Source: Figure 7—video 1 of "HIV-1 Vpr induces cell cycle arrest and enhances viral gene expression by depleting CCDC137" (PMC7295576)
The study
The authors look for host proteins targeted by Vpr and test, in cell lines and primary human cells, how Vpr and its targets bear on the cell cycle and on viral gene expression.

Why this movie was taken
It compares live human U2OS cells infected with a minimal HIV-1 (V1; Gag, Pol, Vif, Vpu and Env deleted or inactivated) that lacks Vpr (V1/δ-Vpr, upper row) or encodes HA-tagged Vpr (V1/HA-Vpr, lower row). Columns, left to right: transmitted light (phase contrast in the caption, DIC in the methods), mCherry (red), mClover-hGeminin (green), overlay. mCherry is encoded by the virus and reports HIV-1 gene expression. mClover-hGeminin(1–110) is a cell-cycle reporter: depleted in G1, present in G2/M, lost at division. Filming began 18 h after infection, one image every 30 min for 48 h. No clock or scale bar is visible in the frames supplied.

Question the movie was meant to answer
Do the cell-cycle reporter and the viral mCherry signal behave differently over time in cells infected with or without Vpr, and if so how?

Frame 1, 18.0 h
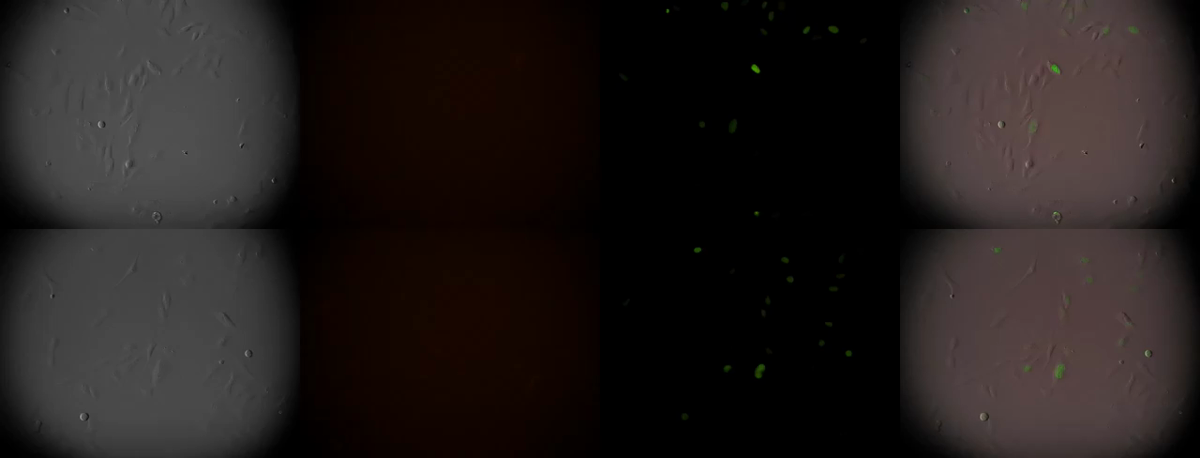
These are U2OS cells, human osteosarcoma cells that crawl and divide as a sparse sheet, infected with a stripped-down HIV-1 that can enter and integrate but, without Gag, Pol and Env, cannot make new infectious particles. Whatever develops should therefore come from the first round of infection. Once the provirus is transcribed, mCherry accumulates and reports viral gene expression. Geminin reports the host cycle: in cycling cells, the APC/C ubiquitin ligase keeps it low in G1, it builds up through S and G2, and APC/C destroys it again as the cell exits mitosis. In other work, Vpr redirects the host DCAF1–CUL4 ubiquitin ligase onto cellular proteins and arrests cells in G2, which should leave geminin high. The two rows test whether that happens here, and whether viral expression changes with it.

At 18 h both cultures look like ordinary asynchronous populations. Most cells are flat and spread, with a few round ones that could be mitotic or dying. Only some nuclei hold geminin, from faint to bright, in both rows, so cells occupy different cycle stages. No cell shows mCherry above the diffuse background; viral protein is probably still below detection, shortly after integration. No Vpr effect is apparent yet.

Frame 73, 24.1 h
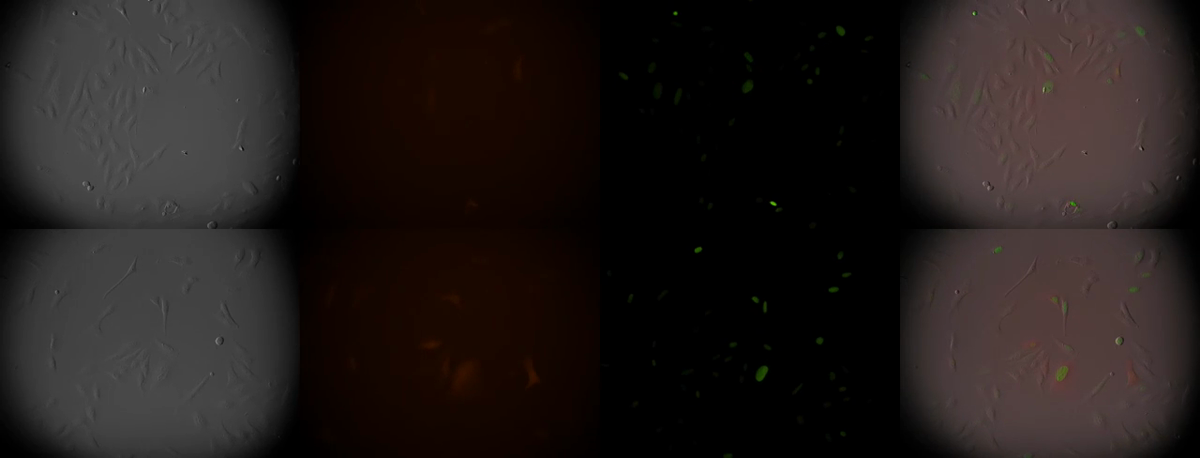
The integrated provirus is now being expressed: mCherry becomes visible in a few Vpr-expressing cells from about 19–20 h and strengthens steadily to 24 h. Cells infected without Vpr show only a few fainter ones. The gradual rise fits stable mCherry accumulating as transcription and translation continue. The head start could reflect Vpr raising viral expression, but a difference in infection dose or cell sampling could also explain so few cells.

The cell cycle still runs in both cultures. New faint geminin-positive nuclei appear, probably cells entering S phase. In the Vpr culture, a geminin-positive cell without detectable mCherry rounds up at about 22 h; an hour later a rounded pair lies there and geminin is gone, as expected when APC/C acts at mitosis. By contrast, the large, spread cell with clear mCherry keeps geminin high for all six hours. That fits G2 arrest, but six hours is too short to exclude a normal S–G2, and another mCherry-positive cell lacks obvious geminin.

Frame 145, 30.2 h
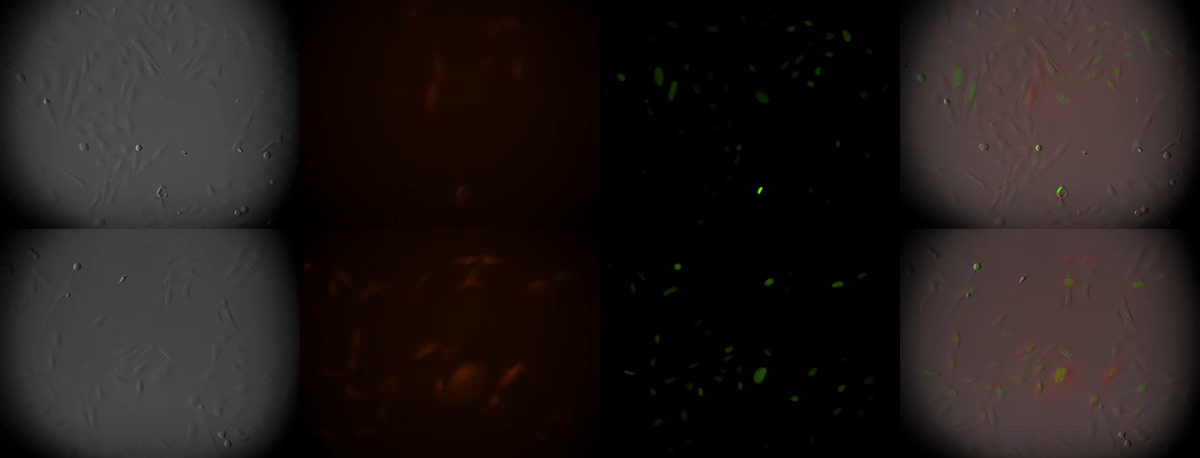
The difference in viral expression widens because more Vpr-expressing cells switch on mCherry: its area grows from about 2% to 5% of the field, against about 1% without Vpr. Two of the new cells, from about 26.5 h, are the daughters of the cell that divided at 23 h. They lack geminin, so the provirus turns on here soon after mitosis, without a G2 state. Cells infected without Vpr also gain signal, but fewer and more faintly. Vpr may raise viral output, though unequal infection dose remains possible.

Division continues in the Vpr culture. A cell without clear mCherry loses geminin by about 24.5 h, and another rounds near 25.5 h and loses it by 26.5 h. A third, near the field edge, expresses weak mCherry: it rounds with geminin at 28 h, is a geminin-free pair by 29 h and re-spreads. Weak viral expression therefore does not guarantee arrest. By contrast, the large spread cell and another mCherry-positive cell keep geminin throughout. More nuclei accumulate geminin in both rows, and a compact cell without Vpr has held it since 18 h, so persistence alone is not diagnostic.

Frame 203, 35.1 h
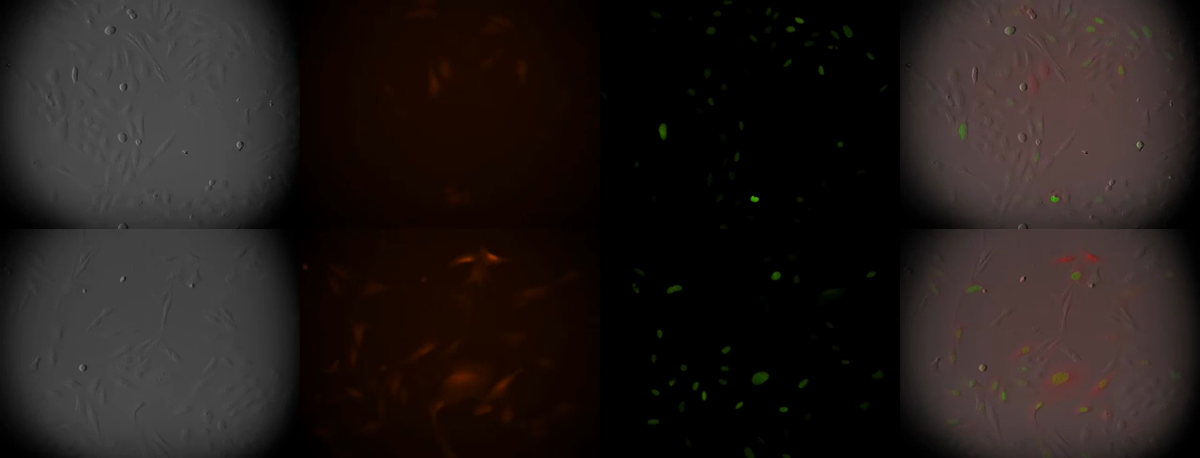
Cells without Vpr still complete mitosis. One of two neighbouring large, geminin-rich nuclei belongs to a cell that is round at 33 h; a cluster of rounded bodies replaces it at 34 h and geminin is gone by 34.5 h. That fits APC/C destroying geminin at division, and the cluster suggests more than two daughters, perhaps a multipolar division. The cell lacked clear mCherry, so it shows that very large nuclei can divide, not the effect of expressing virus.

Cells without clear mCherry also divide in the Vpr culture: one loses geminin by 31 h, and four neighbours round together at 32.5 h and lose geminin by 33.5 h. The large mCherry-positive cell holds geminin after 17 h, which favours G2 arrest. The two brightest cells, sisters born at 23 h, still lack clear geminin, so strong viral expression does not mark G2.

At 35 h another mCherry-positive cell abruptly loses nuclear confinement of geminin, which spreads thinly through a cell that has not rounded. A nuclear-envelope rupture is the likeliest reading; failed mitosis or lost focus are alternatives.

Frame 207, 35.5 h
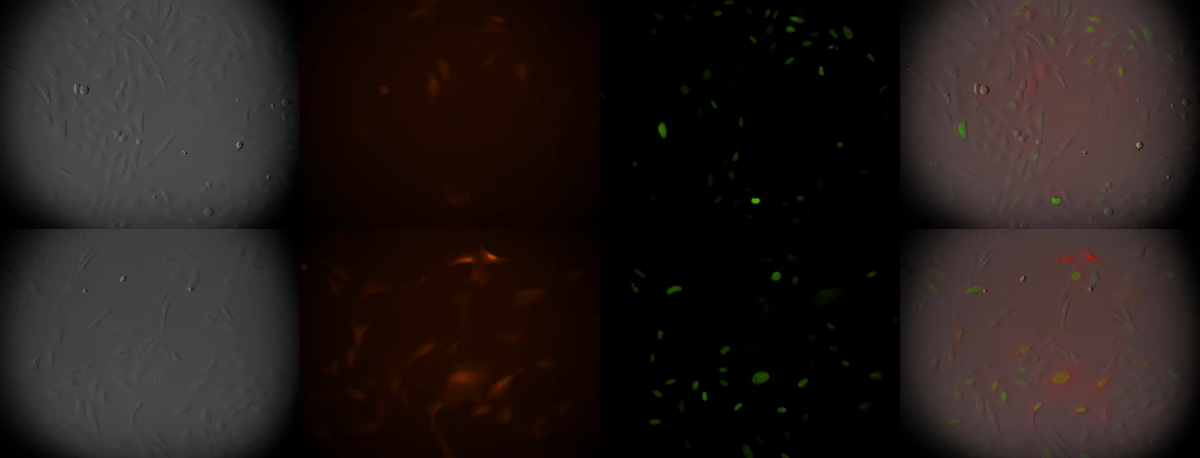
Cells without Vpr are still entering and leaving division, now including one that expresses virus. A flat cell with faint geminin and faint mCherry rounds up, and both signals tighten over it. Rounding concentrates fluorescent protein into a thicker body, so the sudden spot need not mean a burst of viral transcription. The body touching it is probably not its sister: that one lacks both signals and fits a neighbour that was already elongated and geminin-free at 35 h, late in its own division. The virus-expressing cell is therefore just entering mitosis. Nearby, a single rounded cell without clear geminin gives way to a cluster of smaller bodies, fitting cytokinesis after geminin destruction.

With Vpr, the mCherry-positive cell whose geminin had left the nucleus spreads it further: the signal covers about four times its former area at an unchanged total. The reporter has been redistributed, not destroyed, which argues against mitotic exit; the cell has still not rounded. A rounded cell with faint geminin disappears; it may have divided and flattened, or died and detached. The large mCherry-positive cell still holds geminin. The background brightens in both rows together, so viral expression is essentially unchanged.

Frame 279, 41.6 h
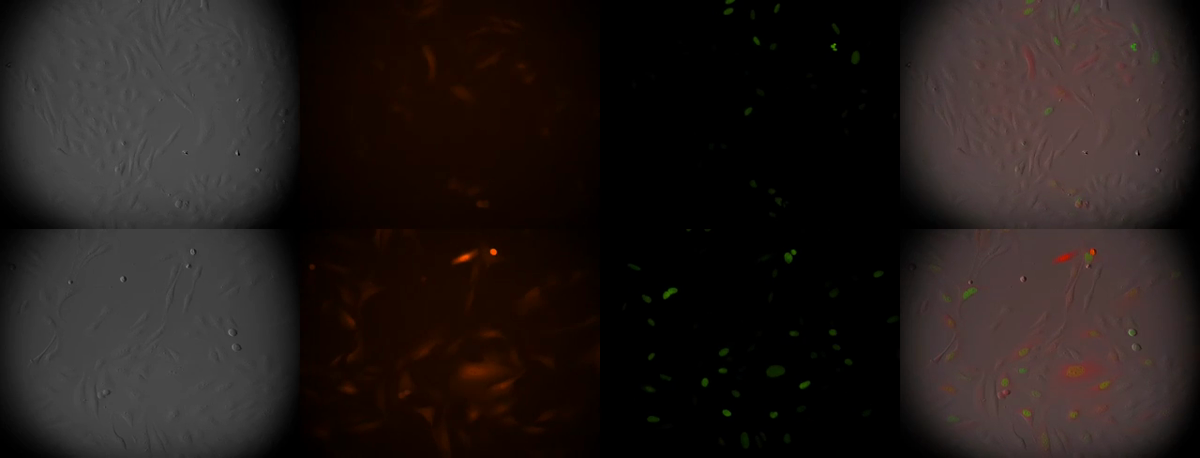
The two cultures' cell cycles now diverge. Without Vpr, cells pass through G2 and divide, and geminin-positive nuclei fall from about 28 to 14. The large geminin-rich cell, faintly mCherry-positive, rounds at 37 h, becomes three geminin-positive bodies at 38 h and has lost geminin by 38.5 h, a probable tripolar division. Other mCherry-positive cells divide at 36 and 39 h. The compact geminin-bright cell, virus-expressing and geminin-positive since 18 h, rounds at 38.5-39 h and becomes a pair at 41 h. Viral expression without Vpr thus does not block division, and its persistent geminin was a very long S-G2.

With Vpr, many nuclei keep geminin while mCherry rises. The large cell stays spread but its nuclear geminin halves while neighbouring nuclei hold steady, so bleaching is unlikely; partial APC/C activity in interphase is possible. The dispersed geminin becomes nuclear again by 37-37.5 h, at about half its total, supporting a resealed envelope.

One of the two bright sister cells collapses into a small ragged ball by 38 h; without prior nuclear geminin, it more likely died than entered mitosis. Another virus-expressing cell rounds with geminin at 40 h and is a geminin-free pair at 41.5 h: it divided.

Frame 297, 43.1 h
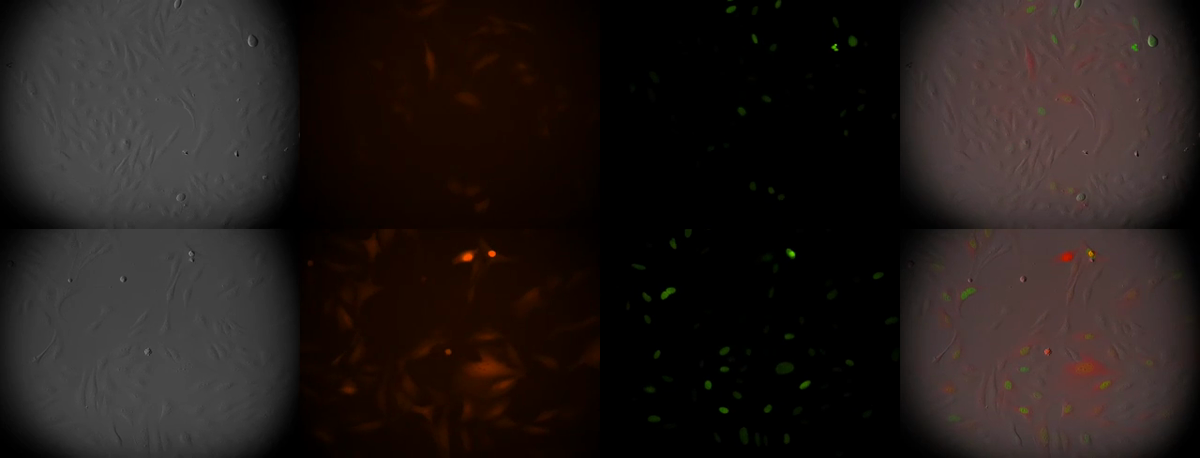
Without Vpr, cells keep entering mitosis and finishing it. A geminin-rich cell rounds up between 42.6 and 42.8 h and still holds geminin at 43.1 h, consistent with early mitosis before APC/C destroys the reporter. The mCherry-positive pair that had just divided flattens by about 42.1 h, and another cell rounds nearby soon afterwards.

With Vpr, the two geminin-free daughters of the virus-expressing cell that divided at 41.5 h flatten into faint, elongated mCherry-positive cells by 42 h, so this was a completed division. Most other geminin-positive nuclei persist in spread cells; the large one keeps its signal at about half the starting level. Viral expression changes little overall. The brightest elongated mCherry cell draws in by 42.3 h, so its brightening may be concentration rather than synthesis.

The mCherry ball is overlapped by the nucleus of a spread, geminin-positive neighbour that has moved against it since about 41 h, so most of the geminin there is the neighbour's. Elsewhere a small ragged mCherry body appears at 42 h and compacts without clear geminin. It lies apart from the daughters and is probably another cell dying.

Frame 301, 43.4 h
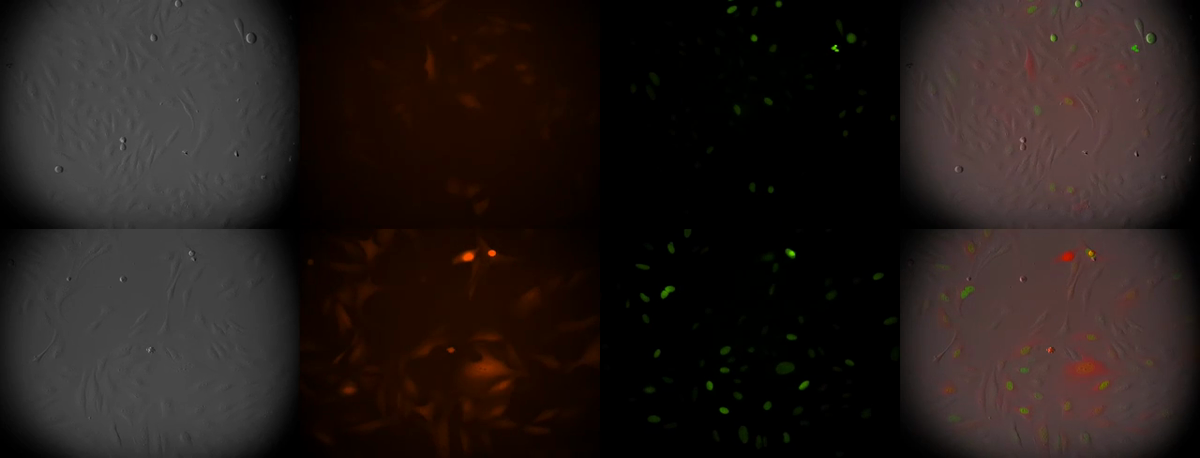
Cells without Vpr keep cycling through mitosis, several at different stages within what looks like one acquisition step. A geminin-positive cell rounds up and keeps the reporter, consistent with mitotic entry before APC/C destroys it. A touching pair of rounded cells without clear geminin appears where one cell had a rounded outline, fitting a division just completed. A third cell that was rounded with faint geminin loses both its round shape and that signal, as expected if it divided and its daughters re-spread, though I cannot pick them out. The geminin-rich cell that rounded near 42.7 h is still round and geminin-positive. None shows strong mCherry, so they mainly report the cycling background.

With Vpr, I see no new division: geminin persists in many spread cells, more dimly in the large one, and viral expression is essentially unchanged apart from a brightening shared by both rows. The small mCherry body turns irregular again, which suits blebbing and death better than orderly mitosis. The bright mCherry ball stays compact beside its geminin-positive neighbour.

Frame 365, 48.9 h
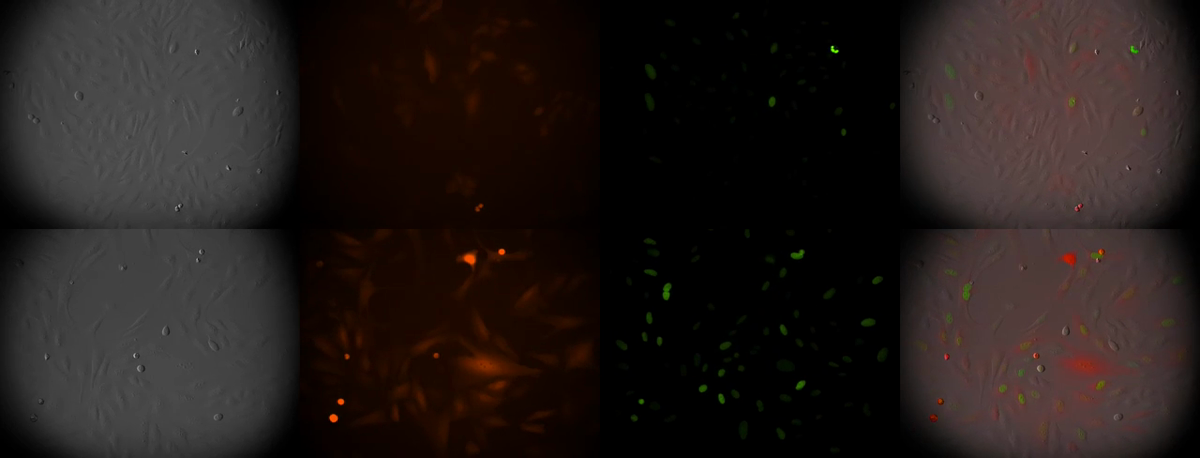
Without Vpr, cells expressing virus still divide: two neighbours round with geminin and mCherry at 44 and 45.5 h, and each gives geminin-free daughters half an hour later. The geminin-rich cell that rounded near 42.7 h takes about three hours to lose the reporter, then leaves a cluster that flattens by 48 h. The daughters of the compact cell that divided at 41 h instead shrink into small mCherry balls, at 45 and 46.5 h, without geminin, and are probably dying. Few nuclei still hold geminin, but a spread virus-expressing one builds it up and keeps it.

With Vpr, geminin persists in many spread nuclei. In the large one, which has not rounded, it falls to about a quarter of the 36 h level by 46 h while neighbours stay bright. This is therefore not a simple hold: APC/C may be destroying geminin without mitosis. One virus-expressing cell divides, round at 46.5 h and a geminin-free pair by 47.5 h. Others fail: one rounds by 44.4 h with a ragged outline, shrinks to a smooth ball and stays so for over four hours with geminin; another collapses around 48 h.

Beside the older mCherry ball, the neighbour's geminin separates from it as a dimmer, lobed shape.

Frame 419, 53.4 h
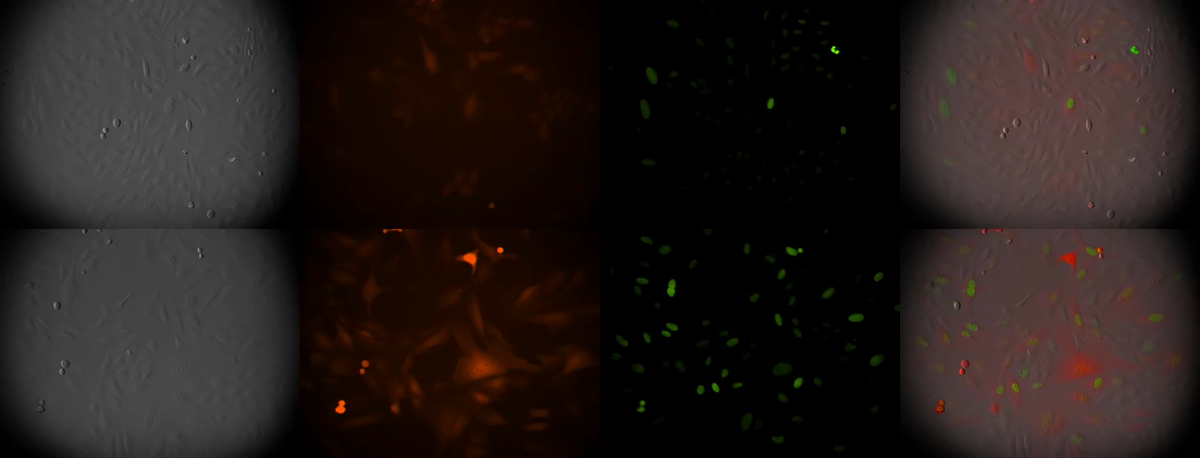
Without Vpr, a new round of the cell cycle is starting: from about 51 h a group of faint geminin-positive nuclei emerges, many in virus-expressing daughters of the 44-46 h divisions, fitting re-entry into S phase some six hours after mitosis. Rounded clusters also keep forming. The two small mCherry balls left by the 41 h division never re-spread; one disappears after 51.5 h, so both are probably dying. The spread virus-expressing cell keeps its rising geminin.

With Vpr, geminin persists in many spread nuclei and mCherry remains far stronger. In the large mCherry-bright cell nuclear geminin stays low until about 50 h and then climbs again as the nucleus enlarges, without rounding. A fall and rise without mitosis would fit an endoreplication cycle, though DNA is not imaged.

Several virus-expressing balls stay rounded, some holding geminin, which suggests mitotic failure or death. One abruptly loses its mCherry at 51.5 h while its body stays in place, fitting a dead cell whose membrane has given way. At 53.5 h an elongated mCherry-positive cell rounds beside an older ball; the two are not sisters.

Beside the older mCherry ball, geminin now resolves into a nucleus and a smaller spot over the ball, so the ball may hold its own geminin after all.

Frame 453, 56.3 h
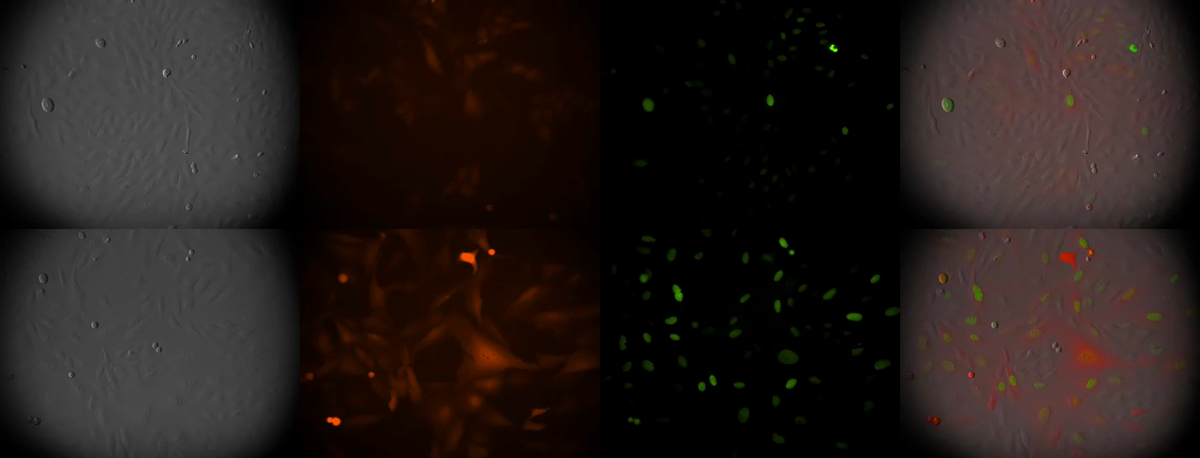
Without Vpr, two neighbouring geminin-rich cells go through G2–M in turn. The first rounds by 54.4 h and loses geminin by 55.4 h, about an hour, as expected when APC/C acts at mitotic exit; the second then rounds by 56.3 h, still geminin-positive. The group of faint geminin-positive nuclei also brightens, supporting S-phase progression.

With Vpr, geminin persists in many spread nuclei and keeps rebuilding in the large one, yet two virus-expressing cells divide. The one that rounded beside the older ball at 53.5 h elongates at 54 h, and two elongated mCherry-positive cells occupy its place by 54.5 h. Another rounds at 54.9 h, becomes a touching pair without clear geminin at 55.4 h, and elongated cells occupy the site by 55.8 h. So detectable mCherry does not guarantee arrest; these cells may have had too little Vpr or acquired it too late. A third mCherry-positive cell rounds by 54.4 h and stays round for about two hours with geminin, suggesting delayed mitosis or early death.

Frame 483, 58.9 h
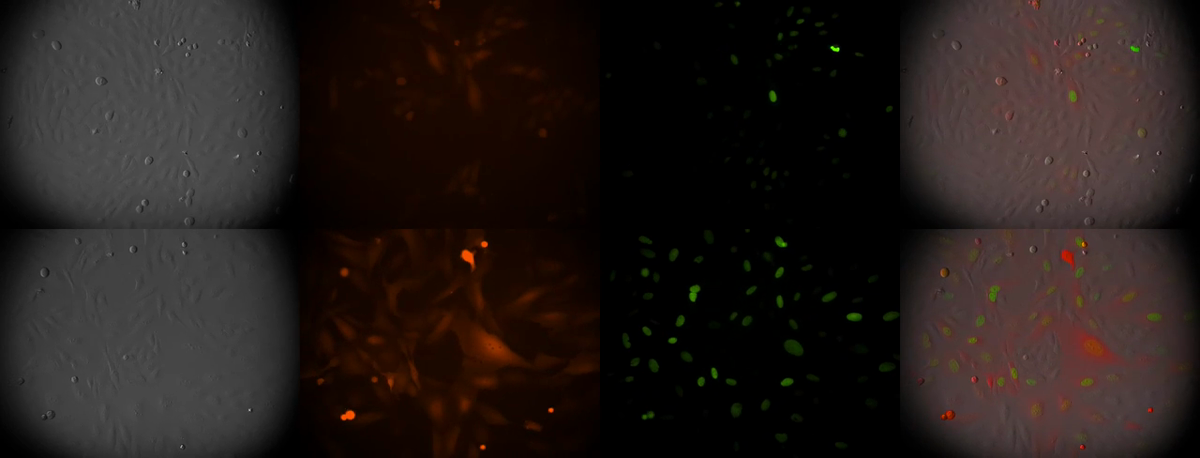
Without Vpr, mitosis keeps running to completion. The geminin-rich cell that rounded by 56.3 h still holds the reporter at 57.2 h, but by 57.6 h a cluster of rounded bodies replaces it and geminin is gone. That fits APC/C acting at mitotic exit, a little over an hour after rounding. A neighbour rounds at 57.2 h and becomes a faintly mCherry-positive cluster by 57.6 h, probably another division in a cell expressing virus. Many more cells are rounded by 58.9 h.

With Vpr, geminin remains in many spread cells. In the large cell it is recovering from its low point near 46–50 h, and dark spots inside its nucleus, probably nucleoli, suggest interphase rather than stalled mitosis. The virus-expressing cell that rounded at 54.4 h is still a round, geminin-positive ball after more than four hours, a mitotic delay far beyond the one to three hours seen without Vpr. An elongated mCherry-bright cell thins by 57.6 h and becomes a small ball by 58.0 h without clear geminin; its small size and lack of a sister favour death over mitosis. Older mCherry balls remain rounded. Division is not blocked throughout: a cluster without clear mCherry appears at 57.2 h and is gone by 57.6 h, probably re-spread daughters.

